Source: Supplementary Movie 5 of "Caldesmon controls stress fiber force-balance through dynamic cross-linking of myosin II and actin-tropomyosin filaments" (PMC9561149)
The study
The authors ask what Caldesmon, a protein that binds both actin and myosin II, does in the contractile actin bundles (stress fibers) of non-muscle cells. They use CRISPR/Cas9 to make human osteosarcoma U2OS cells that lack Caldesmon and compare them with wild-type cells.

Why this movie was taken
It is part of the live-cell comparison of stress fiber behaviour with and without Caldesmon; a companion movie shows a wild-type cell. Here a Caldesmon-knockout U2OS cell, spread freely on an unpatterned fibronectin-coated dish, expresses GFP-Lifeact (green), which labels actin filaments. The bundles of interest are transverse arcs, a contractile type of stress fiber; no structures are labelled in the frames. Single panel, one colour, filmed on a 3I Marianas imaging system, one frame every 10 s for about 30 min (printed clock 00:00:00 to 00:29:50). Scale bar 10 µm.

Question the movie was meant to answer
In a cell without Caldesmon, do the transverse arcs move or change their arrangement over half an hour, and if so, in which direction, how fast, and how do neighbouring arcs behave relative to each other?

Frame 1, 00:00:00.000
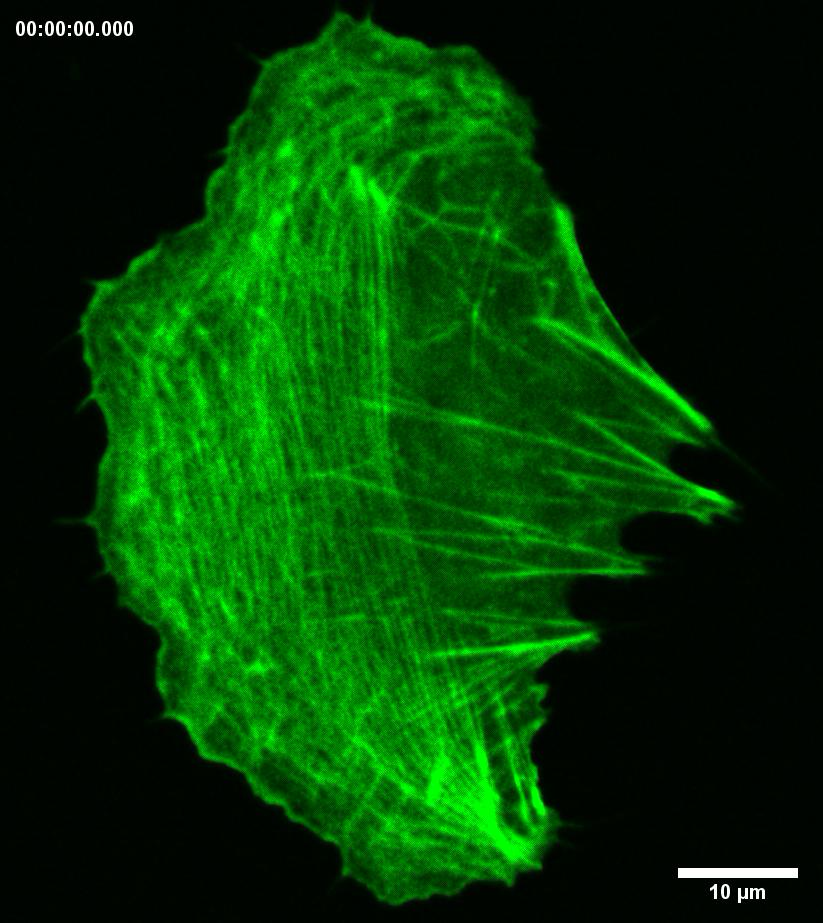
This U2OS cell builds a contractile actin network that normally turns over from front to rear. In wild-type cells, polymerisation at the leading edge feeds actin filaments into the lamella, where myosin II gathers them into transverse arcs parallel to the edge. The arcs then flow toward the cell centre, and neighbours typically align and fuse into fewer, thicker bundles, often linked to adhesions through non-contractile dorsal fibers [PMC4714978]. Caldesmon binds both actin and myosin II, so it could affect how arcs contract, hold together or merge; the experiment asks what arcs do without it.

Even without Caldesmon, the cell has assembled plentiful arcs. Lifeact shows dozens of thin, nearly parallel bundles, roughly 1 to 1.5 µm apart, filling a lamella about 25 µm deep behind the broad, convex edge, which is probably the front. Few have consolidated into thick cables; the most distinct lie at the inner border, beside the sparser, probably nuclear, region. At the lower corner, bundles converge on dense actin that is probably anchored at adhesions. On the opposite side, the membrane bows inward between pointed tips, each holding a straight fiber, suggesting attachments under tension. Lifeact does not report myosin or force, and one frame cannot show flow or fusion.

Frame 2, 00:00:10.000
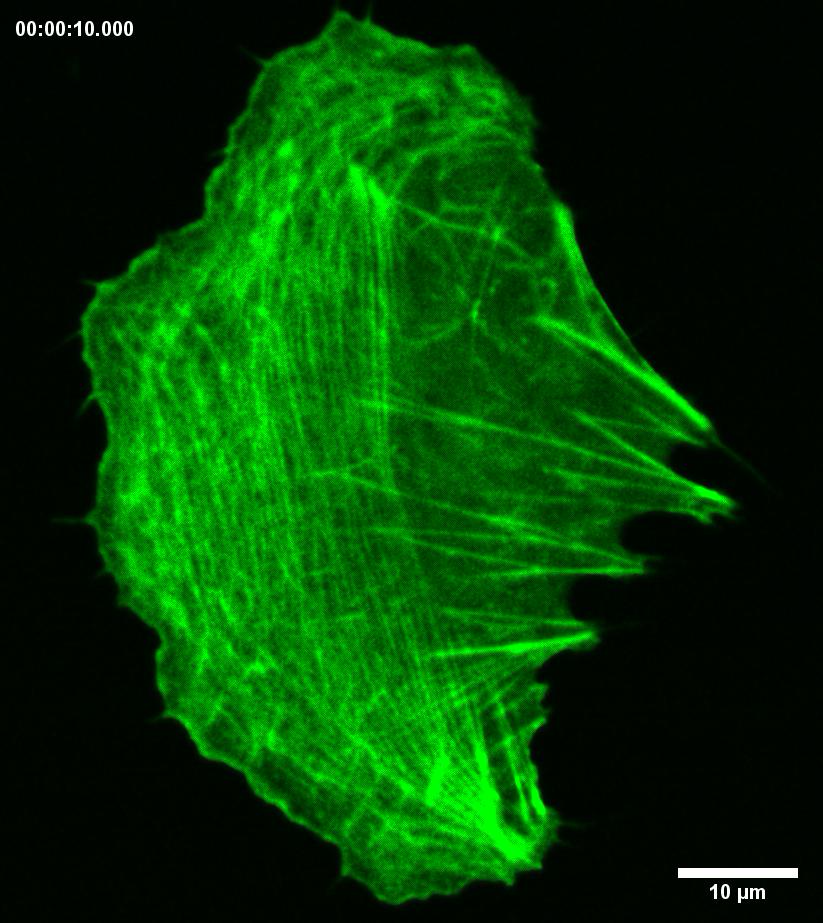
Over ten seconds the arc network holds its arrangement. The thin bundles keep their order and spacing across the lamella, the thicker ones at its inner border stay separate, and I see no fusion or splitting. This does not mean that flow has stopped. In the companion wild-type cell, arcs move inward at only about 0.1 to 0.2 µm/min, so one interval would carry them about 0.03 µm, too little to see. Slow flow and no flow would look the same.

The straight fibers running to the pointed tips, and the membrane curves between them, are also unchanged, consistent with stable attachments and a steady balance of tension. The fine filaments around the bright node in the sparse central region do look different: one below the node fades while a curved strand beside it becomes clearer. These are probably thin cortical filaments bending or turning over, though a slight focus change could do the same.

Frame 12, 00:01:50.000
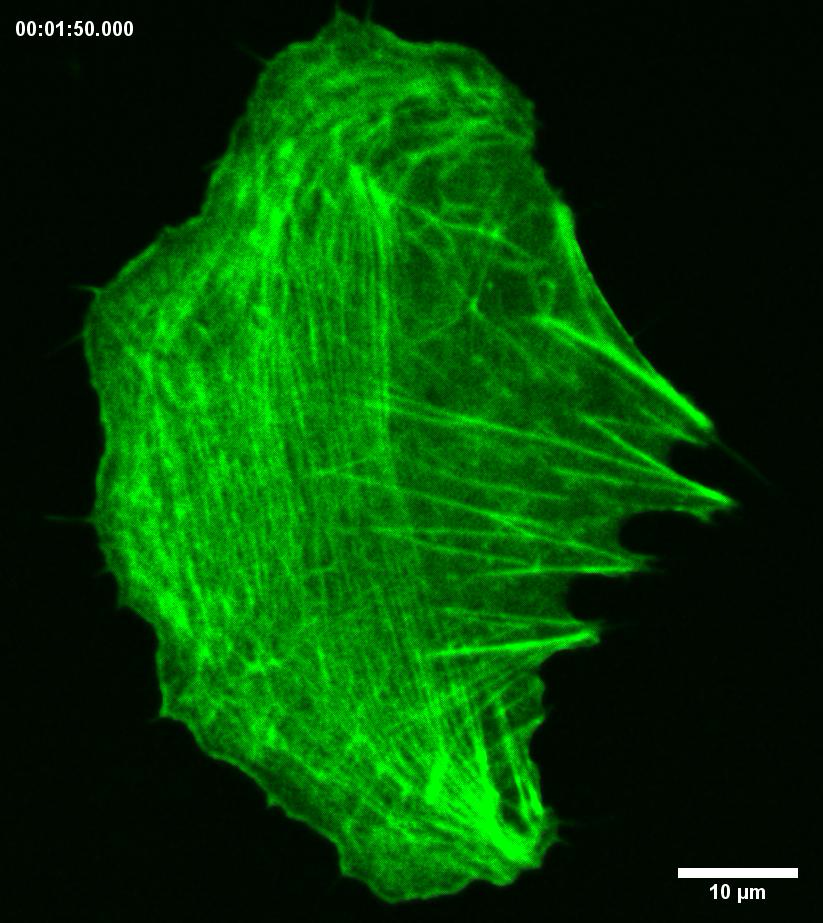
The arcs are beginning to move inward together, slowly enough to miss by eye. In 100 s, arcs in the middle of the lamella shift about 0.1 to 0.4 µm toward the cell centre, roughly 0.1 µm/min, while keeping their order and spacing. Those at the inner border move about 0.15 µm or less. Shared, graded motion points to a network pulled or pushed inward as a sheet, probably by myosin II contraction and actin assembly at the front. I see no clear merging, and the broad edge does not advance, so any assembly there is roughly balanced by rearward flow or disassembly.

Remodelling is also local. In the lower lamella, a short strand sharpens by about one minute and persists, probably through filament gathering or assembly, while the surrounding bundles blur slightly. Around the central node, the curved strand gives way to straighter ones and the node shifts by roughly 1 µm, suggesting pulling within a thin cortical network, although focus drift could contribute. At the concave side the pointed ends hold, consistent with stable adhesions, while a few fiber shafts slide sideways by several tenths of a micrometre.

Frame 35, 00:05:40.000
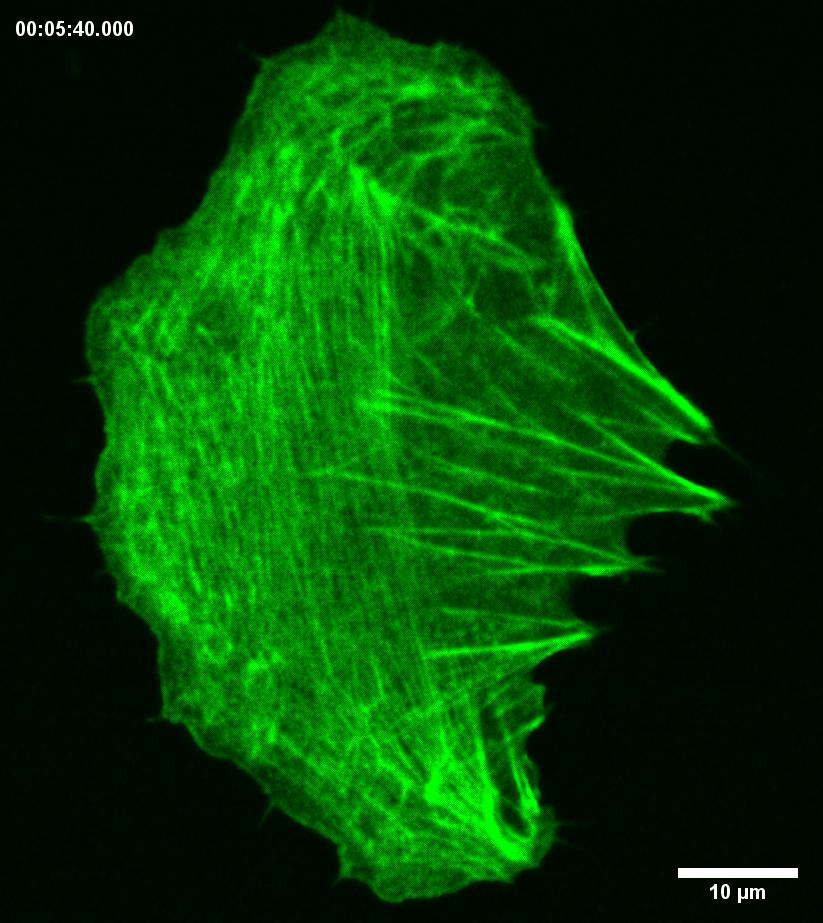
The arcs flow toward the cell centre as a coherent set. In the 3 min 50 s since the last note, arcs in the middle of the lamella move inward by about 0.4 to 0.8 µm, or 0.10 to 0.20 µm/min, less than the spacing between neighbours and so easy to overlook. Most young material near the front moves less, and the innermost arcs, beside the sparse central region, move only about 0.05 to 0.4 µm. The flow therefore brakes at the inner border, perhaps because the nucleus or adhesions resist it, and arcs arriving from outside close up on those already there. They stay separate, without clear fusion. The strand noted in the lower lamella drifts inward by about 0.3 µm and now reads as part of a longer thin bundle, suggesting end-to-end joining or added filaments rather than sideways merging.

Remodelling is strongest at the lower corner. Part of the dense fan thins and the remaining bundles outline a gap, probably because some filaments have disassembled or been pulled aside. The pointed ends opposite hold, although one thin straight strand swings sideways by about 1 µm, so actin shifts between attachments that stay put.

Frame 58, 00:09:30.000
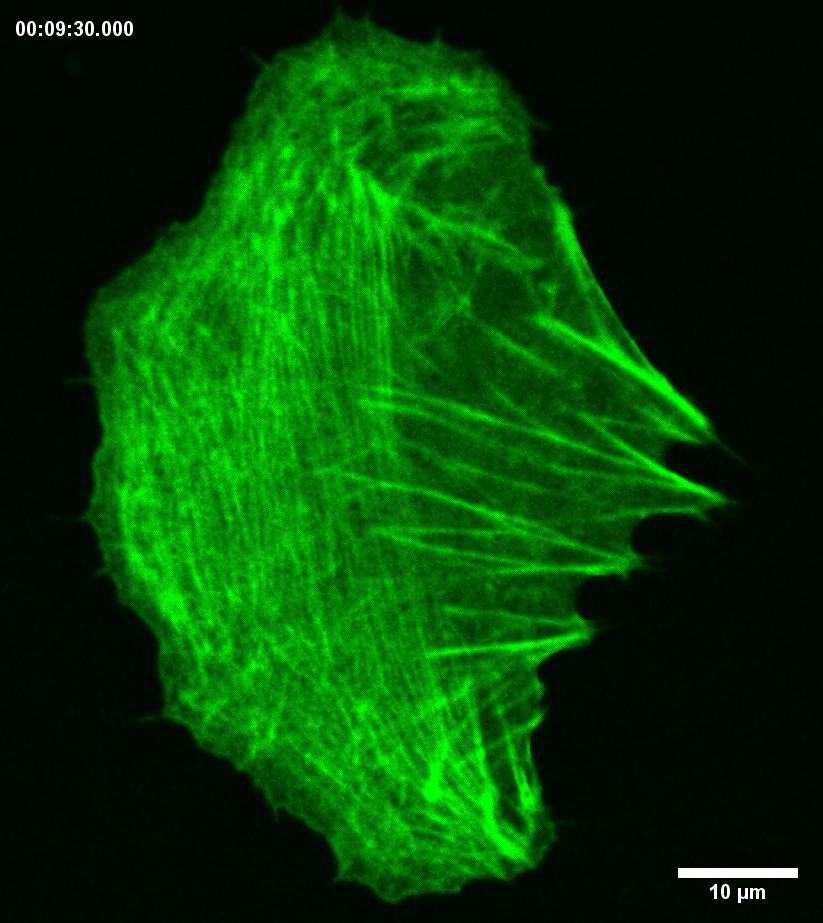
The front of the lamella appears to be making new arc material while older arcs keep flowing inward. A few micrometres behind the broad edge, mottled actin patches gradually give way to a more continuous band of streaks running parallel to the edge. In the lower lamella, a bright cluster of actin persists for about two minutes, then disperses, leaving thin bundles there. Myosin II probably draws the loose network into alignment, though local assembly and disassembly could also contribute.

Arcs in the middle of the lamella move another 0.3 to 0.6 µm inward, about 0.1 µm/min, so they now lie roughly 0.8 to 1.8 µm from where they began. The innermost arcs again move less, by 0.3 µm or less, so the gaps between them and their outer neighbours narrow. The field remains many thin parallel bundles without clear fusion. So Caldesmon is not needed to align filaments into arcs or to carry them inward here, while consolidation stays weak.

At the lower corner, the dense fan thins further and the gap persists, suggesting continued disassembly. The straight fibers opposite largely keep their course, so most attachments appear to hold.

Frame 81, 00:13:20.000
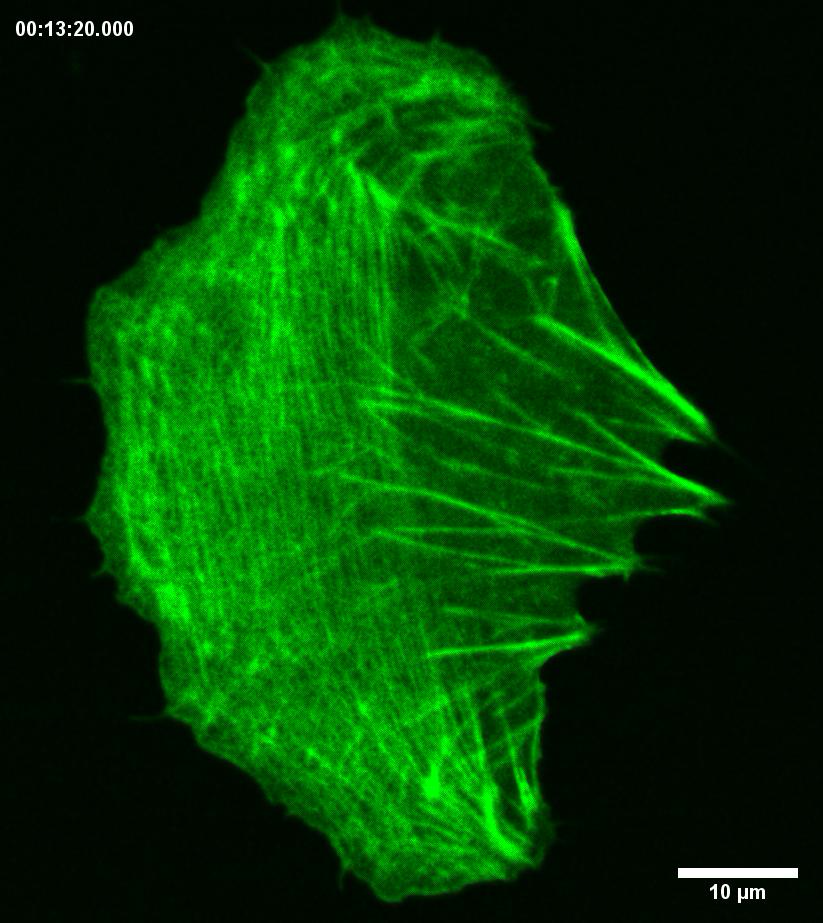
The arc network keeps remodelling at its outer side while flow carries the middle arcs toward a nearly stationary inner set. Just behind the broad edge, the newly aligned band separates into several distinct strands with a narrow gap between two of them, suggesting that loose actin is still being gathered into bundles. The dense actin patch beside them barely moves, so flow is slow in this young material. In the lower lamella, short bright strands persist for a few minutes, then fade into a finer meshwork, probably through turnover or dispersal rather than recruitment into thick arcs.

Arcs in the middle of the lamella move about 0.3 to 0.6 µm more, while the innermost shift by about 0.2 µm or less. Over 13 min the two sets have closed up by about 1 µm or more, yet neighbours mostly remain separate. Arcs can therefore crowd together without Caldesmon and still not fuse readily; weak cross-linking between adjacent bundles is one possible reason.

Thin oblique strands become clearer across the inner arcs, near the ends of the straight fibers. They may link the two systems, though overlap in depth could look the same.

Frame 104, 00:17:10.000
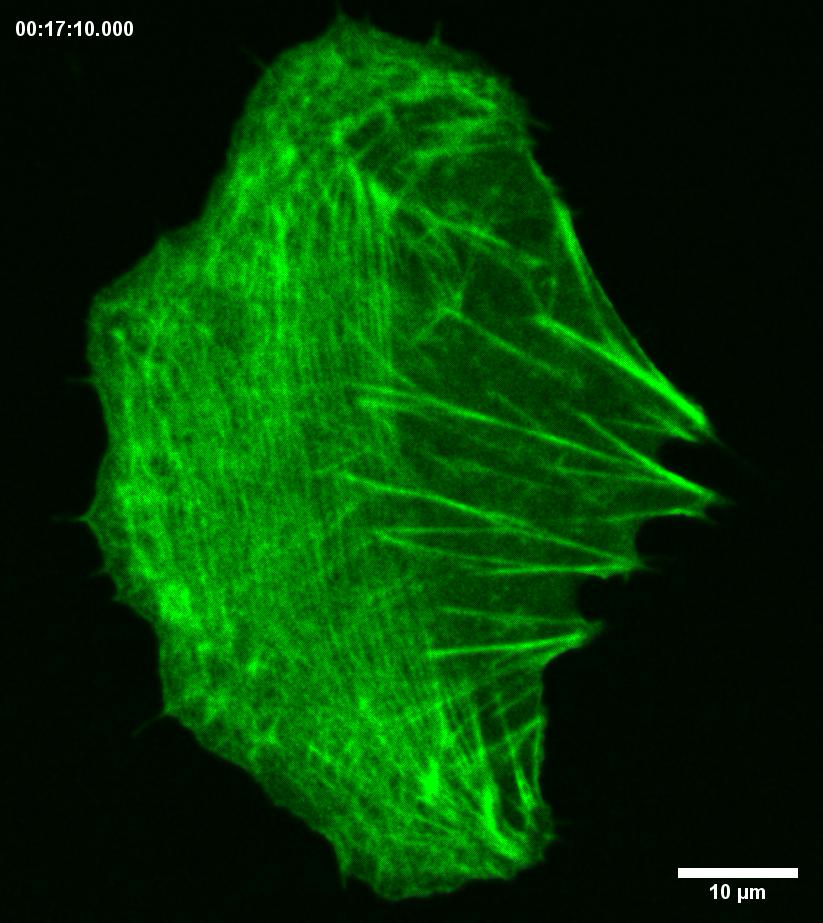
The outer lamella loosens its bundles while the arcs farther in keep travelling toward the cell centre. Behind the broad edge, the strands that had just separated lose definition and return to a patchier weave, while the dense patch beside them stays put. So the gathering I described at 13:20 was at least partly reversible. Filaments probably disassemble or slip apart as fast as they are bundled, although a small focus change could soften them too. A small branched cluster in the lower lamella likewise sharpens and then weakens within a few minutes, without becoming a thick arc.

Arcs in the middle of the lamella advance a further 0.2 to 0.5 µm, nearer 0.09 than 0.12 µm/min, so the flow is slowing. The innermost arcs are almost stationary and still separate. Weaker coupling between actin and myosin II without Caldesmon could slow flow and hinder fusion, but Lifeact cannot test it.

Opposite the front, the second tip from the top draws back by about 0.7 µm, so not every attachment holds. Near the upper end of the cell, fragments form a clearer bundle around a gap, so filaments can still join locally.

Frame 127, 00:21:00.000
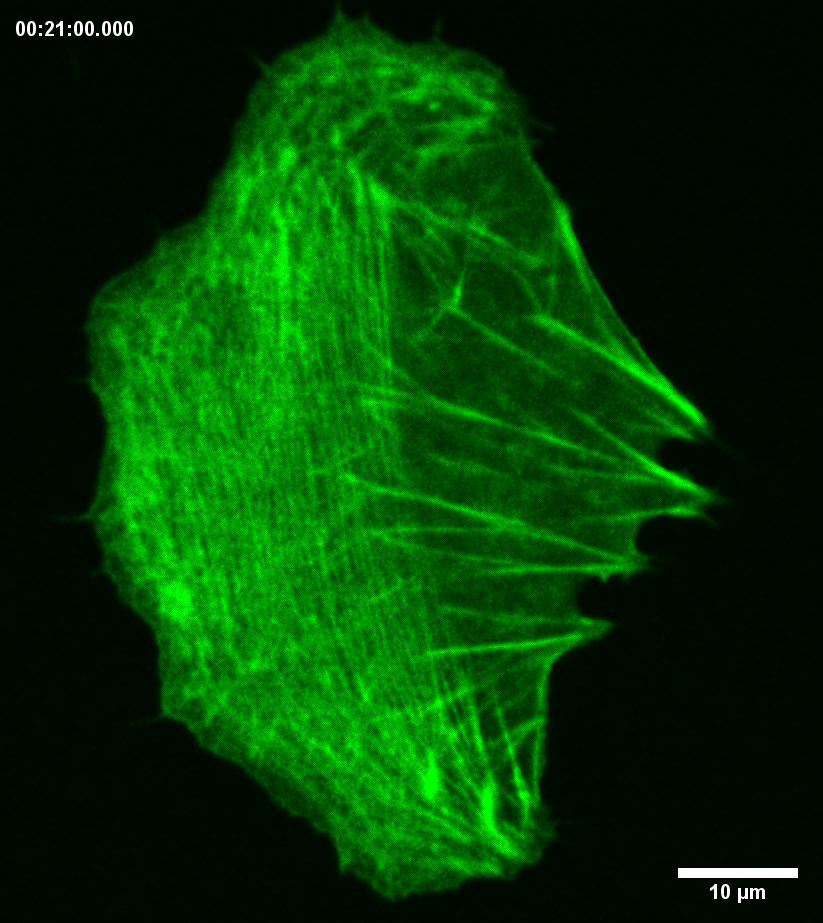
The inner arcs become a cleaner set of parallel bundles while more arcs press toward them from outside. Beside the sparse central region, Lifeact now resolves several thin arcs with narrow gaps still between them, probably because the loose filaments around them have thinned, though sharper focus could contribute. The innermost arcs hardly move, whereas those in the middle of the lamella advance about 0.1 to 0.5 µm, on average near 0.07 µm/min and slower than in the first ten minutes. They now lie about 1.5 to 2.6 µm from their starting places. Neighbours crowd together more than they merge; near the upper end one close pair may be joining, but I cannot separate that from one of them fading.

Turnover continues at the periphery. Behind the broad edge, streaks parallel to the edge re-form by about 19:40, then break into shorter, finer strands late in the interval, while the dense patch stays in place. The clearer bundle I noted near the upper end has fragmented again, so that joining was temporary.

The central node gathers actin into one short, bright arm as neighbouring strands fade, suggesting local contraction or assembly. Opposite the front, one pointed tip extends by about 1 µm while its fiber persists, so that end is not retracting.

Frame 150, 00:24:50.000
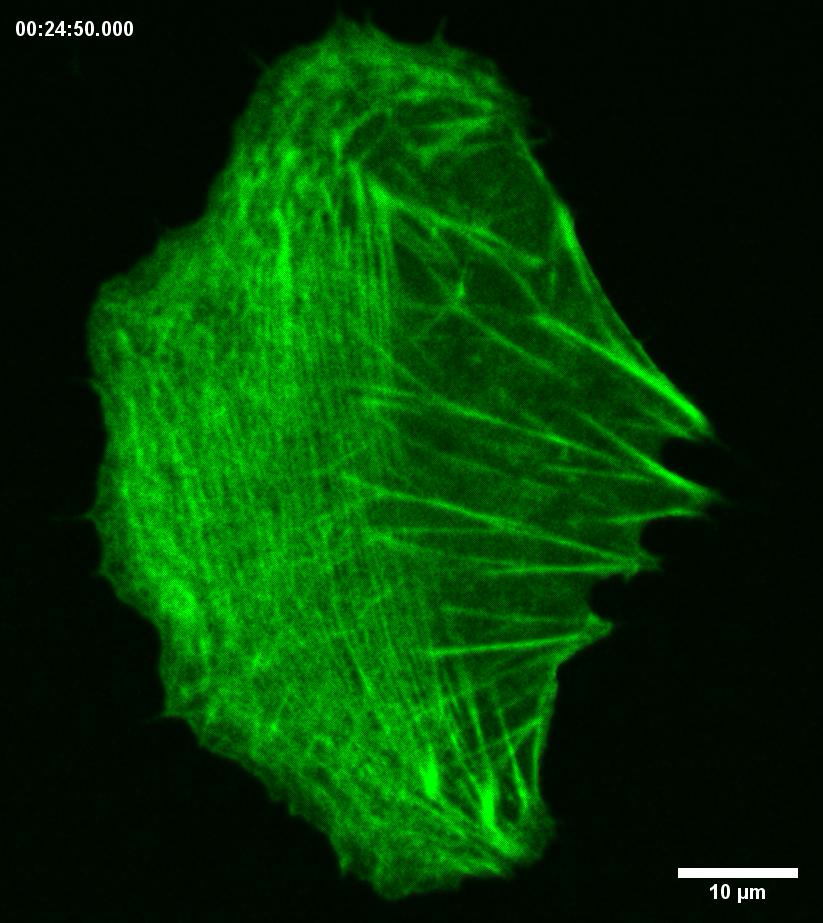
The front of the lamella is gathering its loose actin into arcs again. Behind the broad edge, the short strands seen at 21:00 give way to longer streaks parallel to the edge, so assembly there recurs rather than stopping. The dense patch beside them loosens into a hollow, fainter cluster but hardly moves, suggesting local turnover or dispersal rather than rearward transport.

Farther in, the arcs continue their slow inward flow, side by side. Those in the middle of the lamella advance about 0.2 to 0.5 µm, near 0.09 µm/min, while the innermost bundles move at most about 0.3 µm and keep their order. Midway along the inner border, some lose contrast while thin oblique strands become clearer across them. This could be cross-linking between arcs and straight fibers, or a cortical layer at a slightly different depth.

The central node's bright arm shrinks to a small focus with fine radiating strands, so that gathering was temporary. Opposite the front, one pointed tip and the adjoining membrane extend by about 1 µm while the fibers persist.

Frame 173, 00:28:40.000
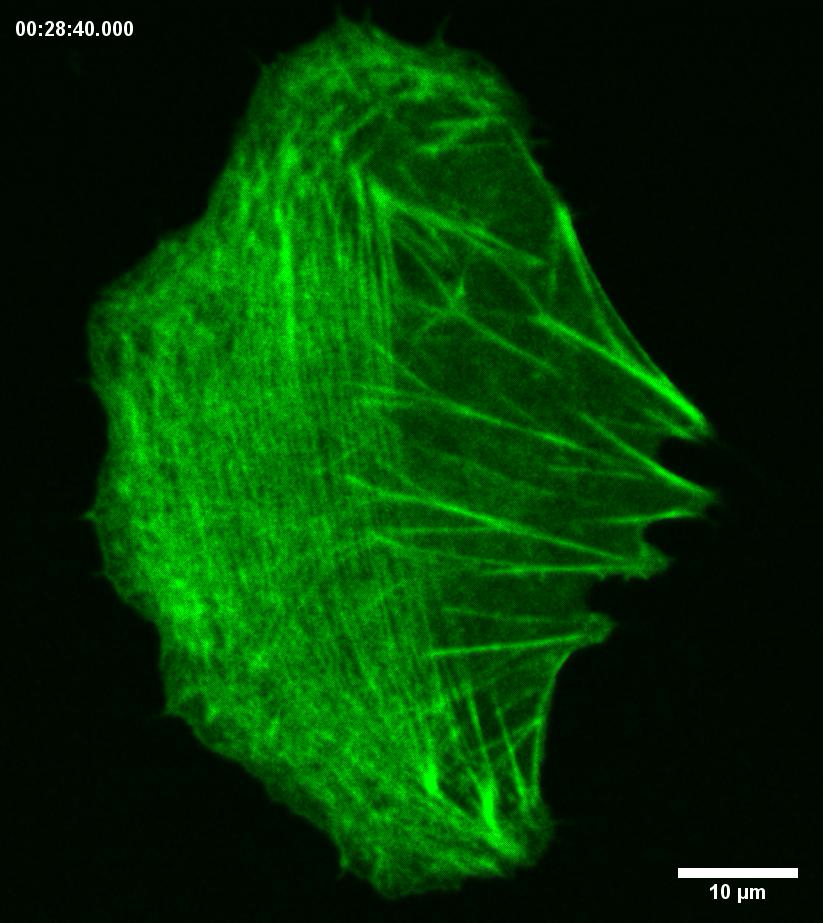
The outer lamella goes through another round of loosening while flow through the arc field slows further. The long streaks that had re-formed behind the broad edge persist for a minute or two, then break into a mottled weave, and the neighbouring actin cluster scatters into small spots without moving rearward. Filament turnover is probably outpacing bundling there.

Farther in, one bundle in the upper lamella becomes longer and more continuous, growing from about 8 to 11 µm, probably by adding or aligning filaments. It shifts inward by no more than about 0.3 µm, along with its neighbours. Arcs in the middle of the lamella advance about 0.1 to 0.4 µm, near 0.07 µm/min, and the innermost hardly move. The arcs stay separate even though the inner ones have been closing up since the start. This cell therefore makes arcs and carries them inward slowly, but seldom fuses them, consistent with weaker actin–myosin coupling without Caldesmon, though one cell without myosin or force data cannot establish the cause.

Opposite the front, one pointed tip extends by about 1 µm while its fibers persist, so its attachment appears to hold.

